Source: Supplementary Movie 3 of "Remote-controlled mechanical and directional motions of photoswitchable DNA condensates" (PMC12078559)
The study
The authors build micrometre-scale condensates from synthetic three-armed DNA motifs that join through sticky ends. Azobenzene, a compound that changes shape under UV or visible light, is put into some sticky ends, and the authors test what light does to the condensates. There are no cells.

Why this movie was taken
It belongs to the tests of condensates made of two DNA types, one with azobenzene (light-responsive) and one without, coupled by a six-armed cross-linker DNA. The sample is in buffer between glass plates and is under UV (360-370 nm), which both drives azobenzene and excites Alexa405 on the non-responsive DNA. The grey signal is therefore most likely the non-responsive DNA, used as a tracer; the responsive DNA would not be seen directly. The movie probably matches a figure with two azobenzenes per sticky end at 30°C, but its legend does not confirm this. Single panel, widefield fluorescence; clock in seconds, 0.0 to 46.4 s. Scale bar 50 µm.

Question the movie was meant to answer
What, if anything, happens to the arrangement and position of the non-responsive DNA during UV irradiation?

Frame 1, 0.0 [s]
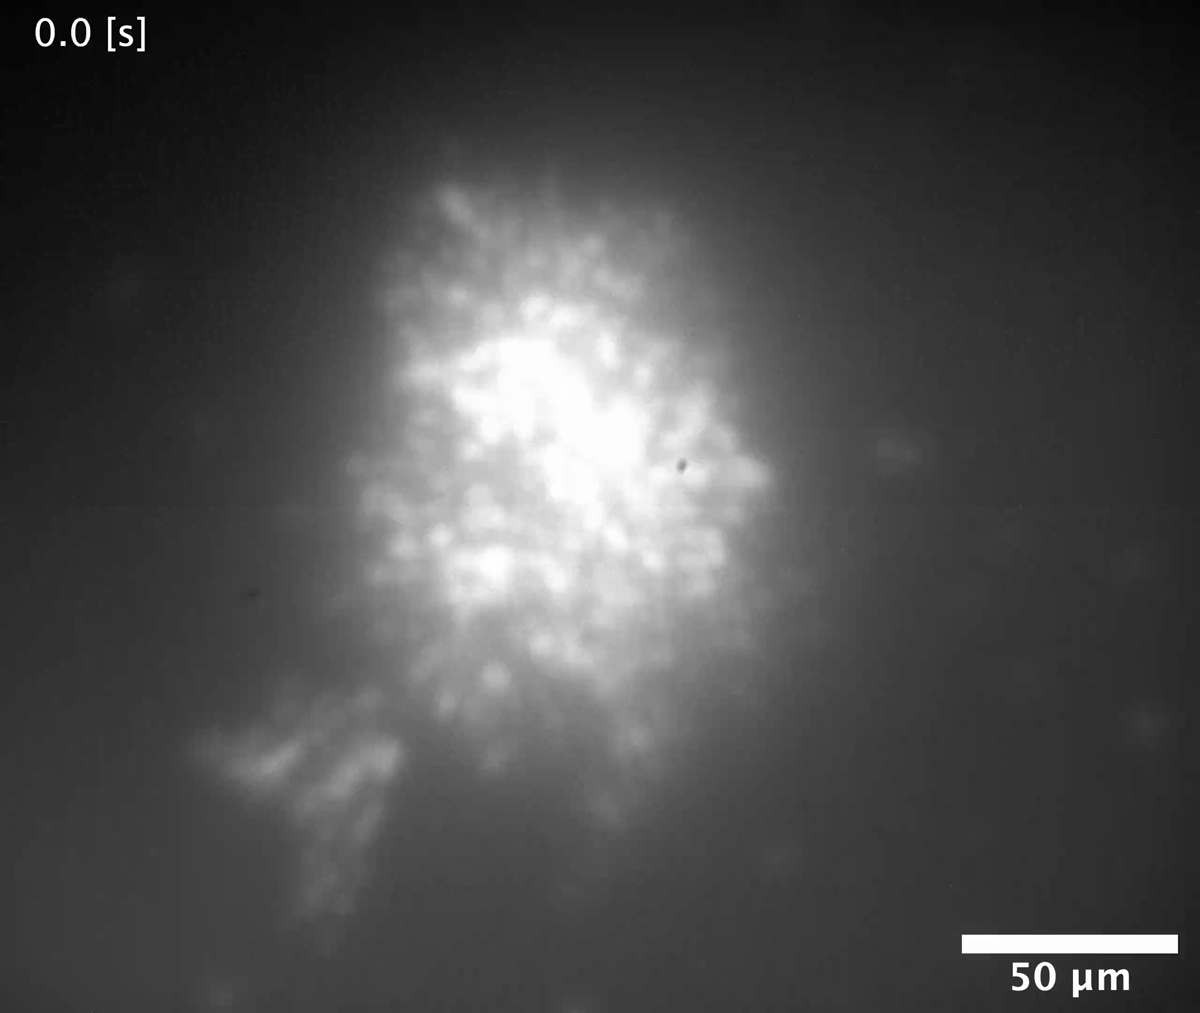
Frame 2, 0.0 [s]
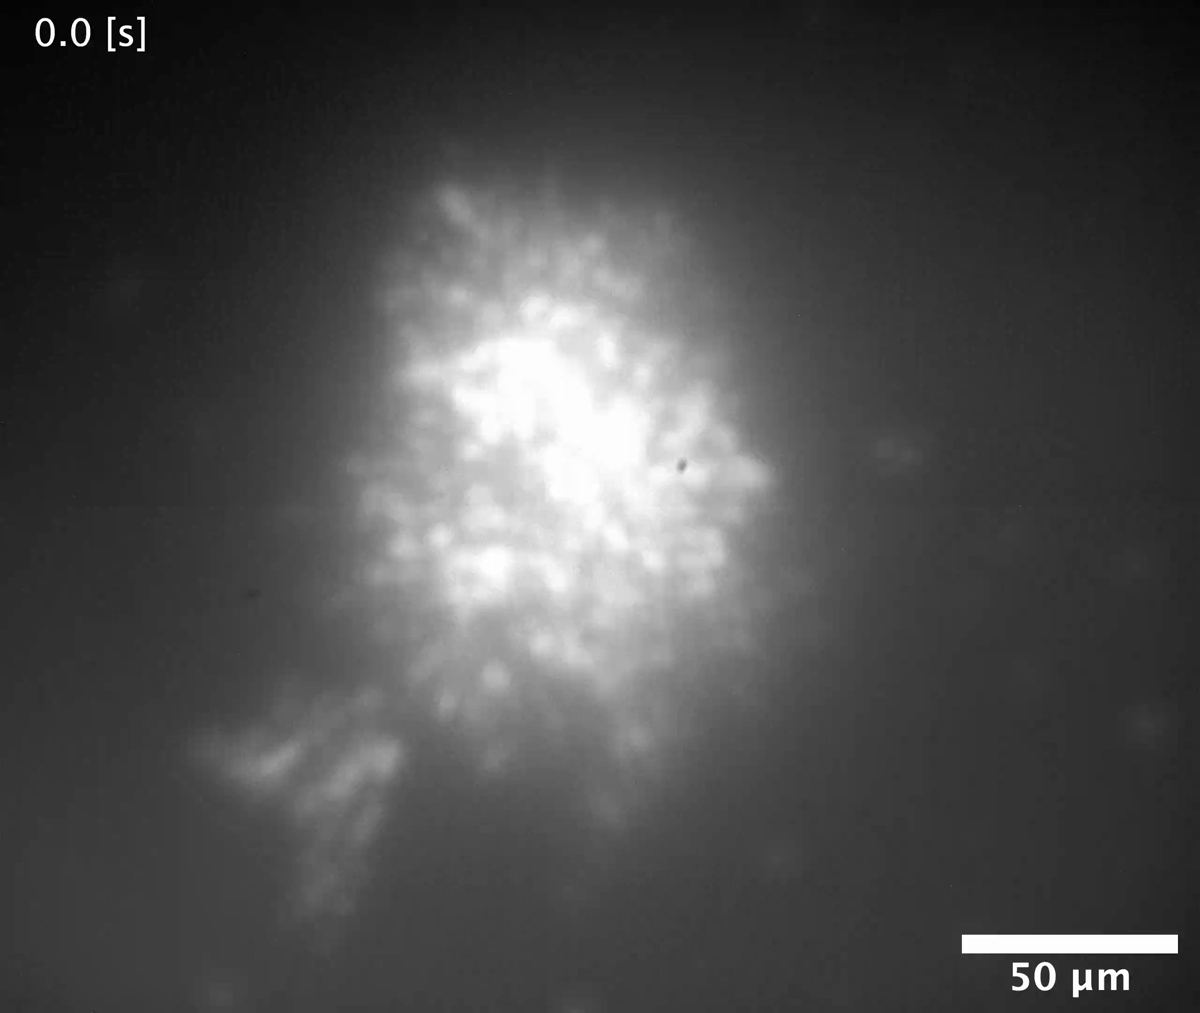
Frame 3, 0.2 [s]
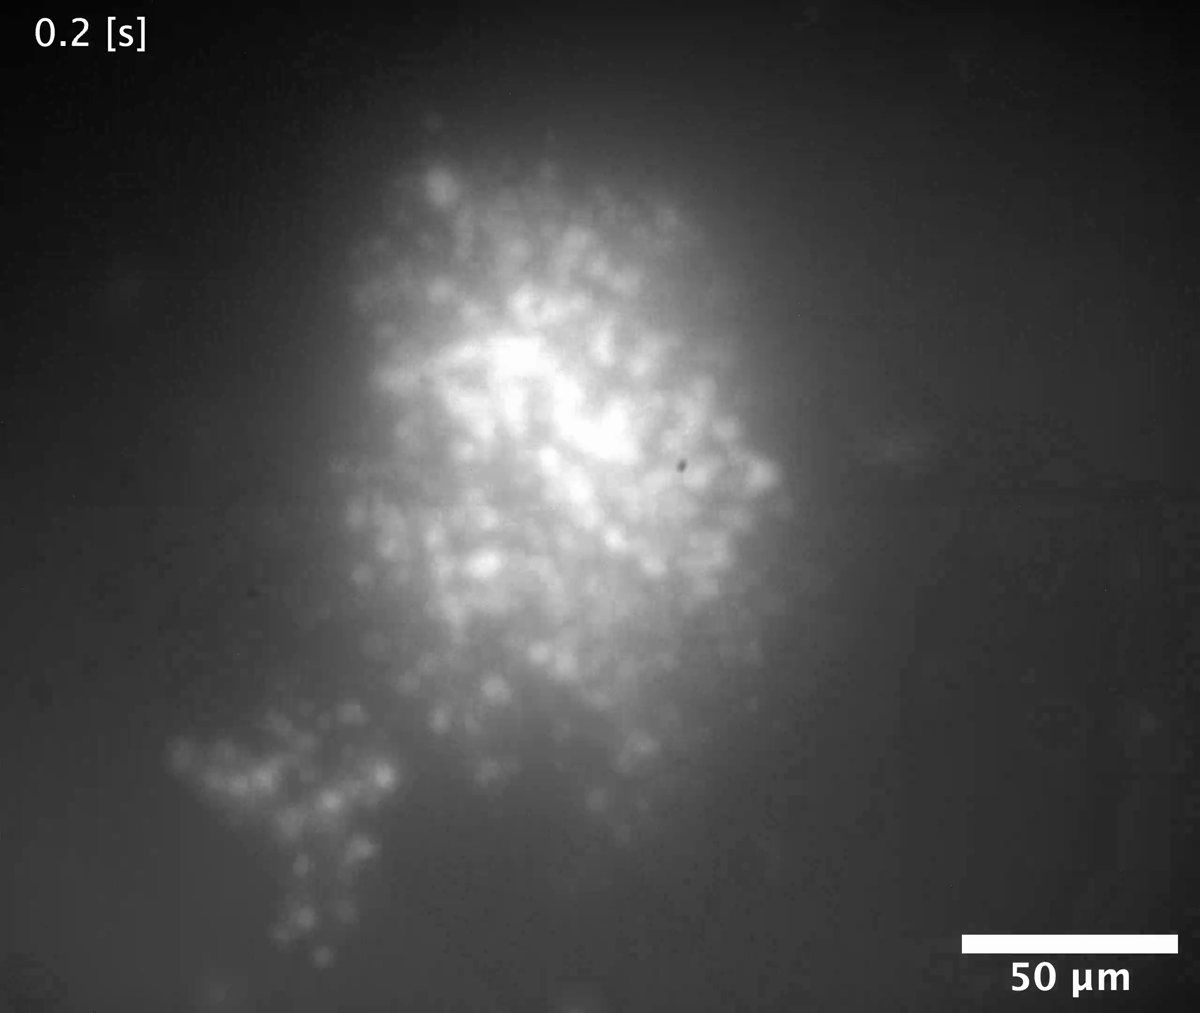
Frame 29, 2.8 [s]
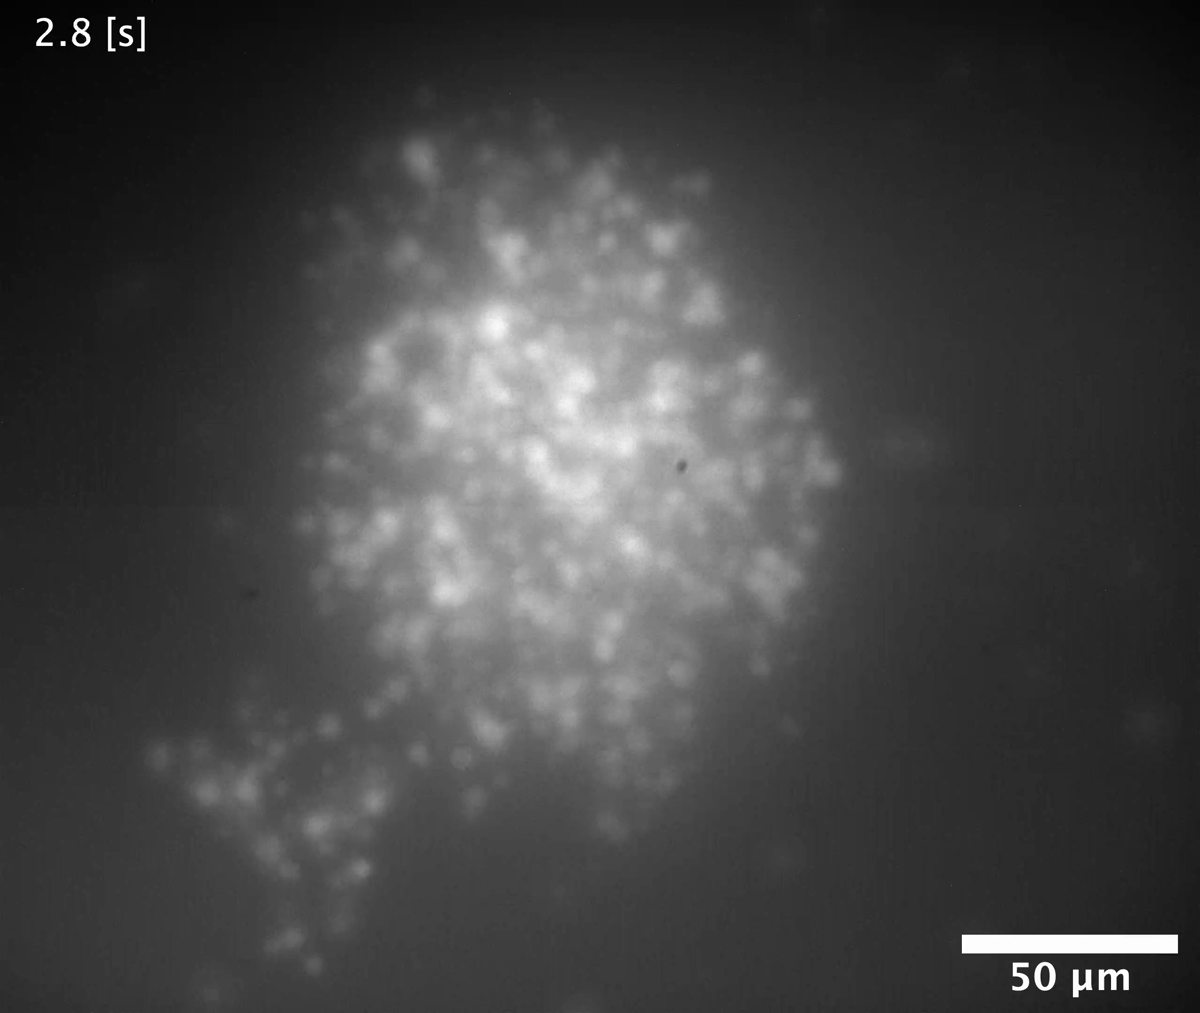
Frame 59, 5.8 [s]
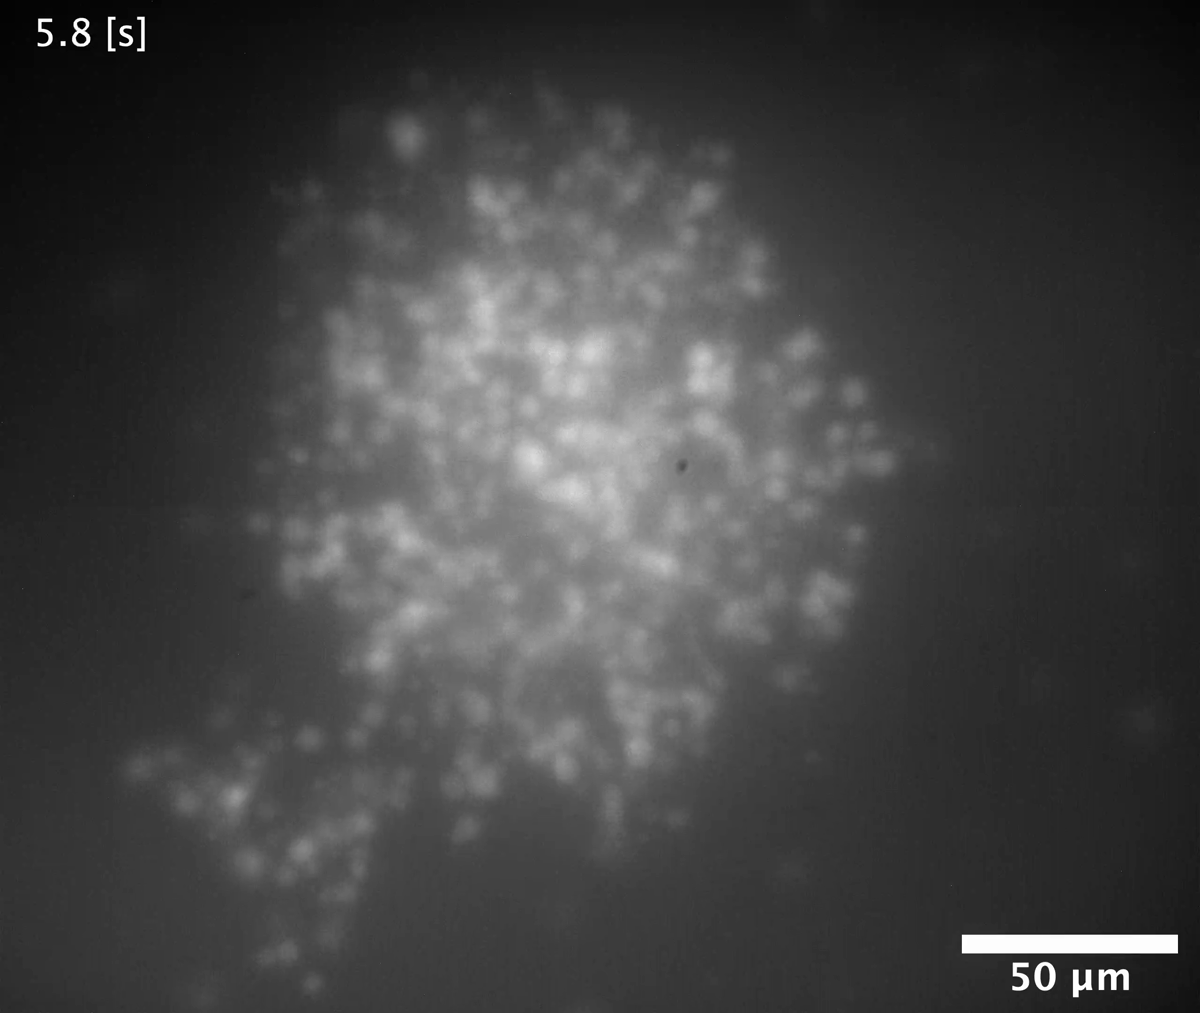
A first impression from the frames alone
The assembly spreads outward on all sides to roughly twice its width, and the clumps survive. Seen: one crowded body about 100 µm wide becomes separate clumps over about 230 µm in 46 s. Opposite edges separate, neighbours mostly stay neighbours, and compact clumps persist, so this is neither drift, random scattering nor wholesale dissolution. Known: cis-azobenzene weakens base pairing. Inference: the unseen responsive DNA loosens, then flows or swells, and carries intact non-responsive clumps as cargo. The projected area grows about fivefold, so the body must either thin strongly or take up much buffer. Local heating or flow is not excluded in this movie.

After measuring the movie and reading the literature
UV makes the DNA cluster spread outward
In this one filmed cluster, UV light was followed by expansion in every direction to roughly two to two-and-a-half times its width within 46 seconds, with the clumps carried along intact, which is the "spread" mode the authors themselves report.

What is not tested comes first: this is one body in one movie, no azobenzene-free, cross-linker-free or unirradiated spread control was found in what I read, and neither the responsive DNA nor the height is imaged while it spreads.

Within those limits the observation is real, and it is the authors' own headline. The crowded body of azobenzene-free clumps opens on all sides: expansion appears in 46 of 46 one-second steps, with little drift or rotation. Accumulated stretch is 2.67-fold across and 2.07-fold down, 5.5-fold in projected area; from 3 s on, where the body is clearer, the area gain is 3.8-fold. All 108 distinct clumps followed from 3 s moved outward. A forward-backward check kept only 52 of them; all 52 moved outward, by a median of 44 µm, and 80% of nearest neighbours were kept against 11% by chance. Those clumps kept their width, about 3.3 µm, and most of their contrast. The spread is not perfectly even: clumps near the centre stretched 2.6-fold, those at the rim 1.9-fold.

Two of two other movies of spreading, both of a related construct, also expand, and visible light reverses them. Movie 4, with azobenzene elsewhere and at 45°C, contracts in 7 of 8 measured windows. Fig. 6 adds that the present construct does not spread under UV at 45°C. Direction thus follows molecule, temperature and wavelength, which makes heating, drift or focus unlikely causes.

The likely cause is the paper's: cis-azobenzene breaks sticky-end bonds, the responsive DNA dissociates, and clumps are carried outward. Fig. 5d shows this very field at 0, 8, 16 and 46 s, with responsive DNA compact before and diffuse after, and the text cites this movie. Supplementary Figs. 6 and 8 show dilation and radial tracks in sister experiments, and supplementary section 7 names a gradient of dissolved motifs as the drive. The first reader's "loosens, flows or swells" is near the mark, but dissociation is what is reported.

What is left as new is descriptive. The spread slows faster than free diffusion after about 30 s and keeps neighbours together, hinting at swelling toward an end state. But between 5 and 30 s an exponential and a power law fit equally well, and contact with glass or a used-up source would look alike. The nearest other paper opened, on DNA gel beads dissolved or swollen by DNA strands (PMC7912653), uses neither light nor embedded clumps. The finding is confirmed, already reported and of low novelty.

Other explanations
1. Local UV heating or convection: about 3%. Against: the same construct does not spread under UV at 45°C and Y1x7 barely moves at room temperature (Fig. 6); Movie 4 contracts; added visible light pulls bodies back. For: no azobenzene-free spread control found.
2. Drift, zoom or focus: below 1%. Little net translation, positive divergence in 46 of 46 steps, fixed dust speck.
3. Brownian scattering of freed clumps: below 3%. 52 of 52 checked clumps went outward and 80% of neighbours were kept; the paper finds upward-curving displacement curves.
4. Gravity slumping of a liquefied pile on glass: about 10% as a contributor. Reversal by visible light (in Y3x5) argues against it as the main cause; height not imaged.
5. Swelling of a still-connected weakened network rather than dissolution: about 20% as the physical form of the best explanation. For: neighbours kept and slowing faster than diffusion. Against: green signal becomes diffuse after UV; centre stretches more than rim, so it is not an even swelling.

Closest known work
PMC12078559 (source paper, opened): the same movie, spread, intact clumps and cause. Left as new: only descriptive measures (strain rate over time, neighbour retention, centre stretching more than rim).
PMC7912653 (opened, passages): DNA gel microbeads are dissolved, swollen and shrunk by strand displacement. Same: loosening DNA bonds dissolves or swells a gel. Differs: DNA-strand trigger, no light, no embedded clumps spreading.
PMC10275875 (abstract only): enzyme-cut DNA nanostar droplets form vacuoles that pop and move the droplet; different trigger and geometry.
PMC12887606 (abstract only): RNA droplet dissolution and segregation by ribozymes; no light.
PMC5093767 (abstract only): azobenzene surfactant drives particle motion at a wall; different material.

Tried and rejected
Nearest-neighbour spot linking underestimated fast early motion; replaced by 1 s image correlation. A full-resolution run gave no output. A texture-threshold area filled the frame and its spot counts were noisy, so clump number over time is not reported. Correlation on Movie 6 locked onto fixed overlay or dust; replaced by thresholded area. Forward-backward check: 94 of 108 trackers survived backward, only 52 returned within 2 µm and 58 within 4 µm, so about half the long tracks are not reliable clump by clump. My first wording, "nearly affine" and "evenly", is withdrawn because centre and rim stretch differently. The "exponential decay" claim is narrowed. Sign control: the same code returns contraction for Movie 4 and for visible light in Movie 5.

